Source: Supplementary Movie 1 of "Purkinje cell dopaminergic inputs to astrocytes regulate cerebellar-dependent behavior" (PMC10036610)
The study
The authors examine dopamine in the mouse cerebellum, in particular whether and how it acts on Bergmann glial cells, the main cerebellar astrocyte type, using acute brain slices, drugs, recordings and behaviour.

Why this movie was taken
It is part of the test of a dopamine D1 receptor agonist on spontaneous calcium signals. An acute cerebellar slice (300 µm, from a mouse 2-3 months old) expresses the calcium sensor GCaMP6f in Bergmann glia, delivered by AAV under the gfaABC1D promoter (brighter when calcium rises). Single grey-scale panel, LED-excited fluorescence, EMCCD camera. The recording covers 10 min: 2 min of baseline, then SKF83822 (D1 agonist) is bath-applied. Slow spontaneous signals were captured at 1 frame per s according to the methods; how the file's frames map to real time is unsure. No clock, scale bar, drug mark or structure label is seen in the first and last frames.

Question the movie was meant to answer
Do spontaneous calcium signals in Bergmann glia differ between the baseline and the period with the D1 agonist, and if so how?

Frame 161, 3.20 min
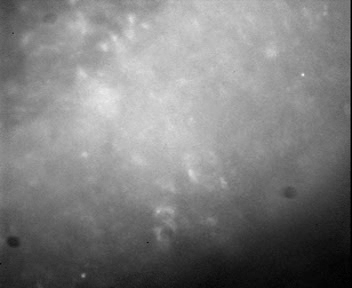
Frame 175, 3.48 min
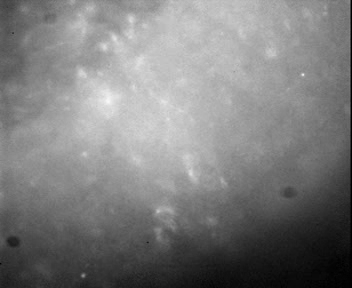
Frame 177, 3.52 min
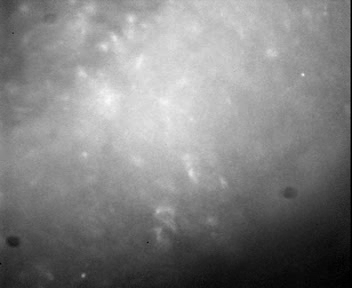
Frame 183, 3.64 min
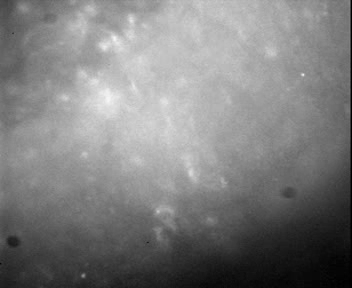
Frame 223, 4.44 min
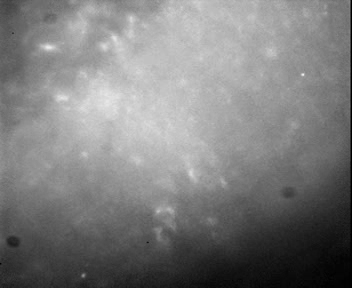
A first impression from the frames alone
A single collective calcium burst across about a third of the field, about 1.5 min after nominal agonist onset. Seen: diffuse GCaMP6f signal climbs about 6% within about 2 s (3.50-3.54 min), then returns to its starting level by 3.64 min; no travelling front is resolved, while the curved structure and sparse margin barely change. Every other event is local, and nothing comparable occurs in the rest of the 10 min. Known: Bergmann glia in living mice can show purinergic radially spreading bursts. Inference: a rapid shared drive (ATP, glutamate or noradrenaline release, or gap-junction coupling) recruited many fine processes, perhaps favoured by D1/cAMP priming as the drug washed in. One event after a 2 min baseline cannot establish drug dependence.

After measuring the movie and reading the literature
One brief, wide calcium flash in cerebellar glia
In one of two recordings of mouse cerebellum slices, a patch of support cells roughly 0.2 mm across brightened almost all at once, a single time, and faded within a few frames; its trigger is unknown and nothing shows that the dopamine-like drug caused it.

Bergmann glia in this slice mostly show small, local calcium events. Once, at frames 176-182, a large patch brightened together: 1 event, in 1 of the 2 movies the paper provides. The tests that would reveal its cause (vehicle, blockers, faster imaging, a calcium-insensitive channel) cannot be run on these files, so the cause and any link to the drug stay untested.

What is seen is firm. The core rose about 11% in movie grey levels, mostly within two frames, and faded with a constant of 2.15 frames. At half maximum it covers a tenth of the field, about 200 µm across. Half of the bright blocks exceed 2%, at most 18% at any other time after the bleach. The image did not move and frames were not duplicated or saturated. Fixed features outside the core rose only 1-4%, like the halo around them; they argue against a uniform light jump but cannot exclude a local illumination change.

Timing is close to common: 115 of 166 blocks peak at frame 177 and 36 at 178, and centre and rim differ by about 0.1 frame. Against strict synchrony, block scatter exceeds noise and a second component holds 11% of the variance. A brief shared input fits best, but a smaller or deeper source blurred by scattered light, or a front faster than the frame rate, is not excluded. The first reader's transmitter candidates and D1 priming are possible, not shown.

The drug link is weak. A random event falls in the agonist period four times in five. Movie 2, with a store-release blocker, shows none, though a quarter-size copy inserted there is detected; it is one different slice. Supplementary Fig. 5d may show a shared peak with a D2 agonist (by eye).

The passages, Fig. 3 and Supplementary Fig. 5 that I viewed do not report the burst. Supplementary Fig. 5c shows this field, but its trace matches later frames 361-430 (r = 0.97, next best 0.80). That match exposes a time conflict: 0.31 s per frame by the printed bar, 1.2 s if the file spans 10 min. Durations in seconds should not be trusted.

The nearest known result I opened is a review of purinergic bursts in vivo, possibly due to injury. What remains new is one brief, front-less example in a slice. The primary wave and parallel-fibre papers could not be opened. I class it as a single case of a known kind, of modest interest.

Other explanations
1) Lamp, gain, focus or motion artefact: motion, focus and duplicates excluded. A uniform lamp jump cannot give 11% in the core and 2% outside; a local change in the illumination profile is not formally excluded, because no calcium-insensitive marker lies in the core. About 6%. 2) One smaller or deeper glial source blurred by scatter: explains the smooth profile and common time course; event texture is unrelated to resting texture (r = -0.12). Against: event texture repeats between frames 177 and 178 (r = 0.68, pre-event pairs 0.21-0.52), so some structure is in focus. About 22%. 3) Known purinergic expanding burst, possibly from slice damage (reviews): no front seen, but one faster than the frame interval would be missed. About 25%. 4) D1 agonist caused or primed it: one event about 76 frames after 20% of the file; chance alone puts it in the agonist period with probability 0.8. Not testable. 5) GCaMP leak into neurons: promoter is astrocytic and the paper reports S100β overlap; untested for this slice, about 5%.

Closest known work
Nearest opened: PMC8215280, a review: Bergmann glia 'bursts' are spontaneous, radially spreading, purinergic, and possibly caused by trauma-released ATP. Same: spontaneous, collective, bounded. Left as new: only that this one is in an adult slice, brief, and without a resolved front; n = 1. PMC4488625 (opened), review: transglial waves need ATP and stores; parallel-fibre bursts in vitro evoke AMPA, mGluR and P2Y calcium rises. Same: shared drive is known when evoked. Differs: not spontaneous. PMC8706707 (opened): zebrafish cerebellar radial glia waves, blocked with gap-junction block; other species and age. PMC8304447 (opened): P5-7 mouse slices, few active glia, single-cell events of about 10 s; no collective event in the passages read. PMC5299530 (abstract only): dopamine-evoked calcium changes in hippocampal astroglia. PMC2651231 (expanding waves) and PMC6673913 (evoked by parallel fibres) could not be opened.

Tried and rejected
Uniform light jump, motion, focus, duplicates, saturation: rejected as the cause of the core. Travelling front: radial delay at most about 0.1 frame, with weaker signal at the rim; not a proof of simultaneity. Second burst in the movie: frame 296 is smaller and limited to the upper left. Step in general activity after the burst: mean fraction of active blocks 3.3% and 4.2% before, 3.7% just after, then 4.6% and 5.0% later, so no step, although a slow rise late in the file exists. Burst as the event in Supplementary Fig. 5c: rejected. Precursors: two spots, (167,103) and (140,60), brightened about 8-10 frames earlier and outlasted the burst; they could mean local ignition, but local events are common and no base rate was measured, so no claim.

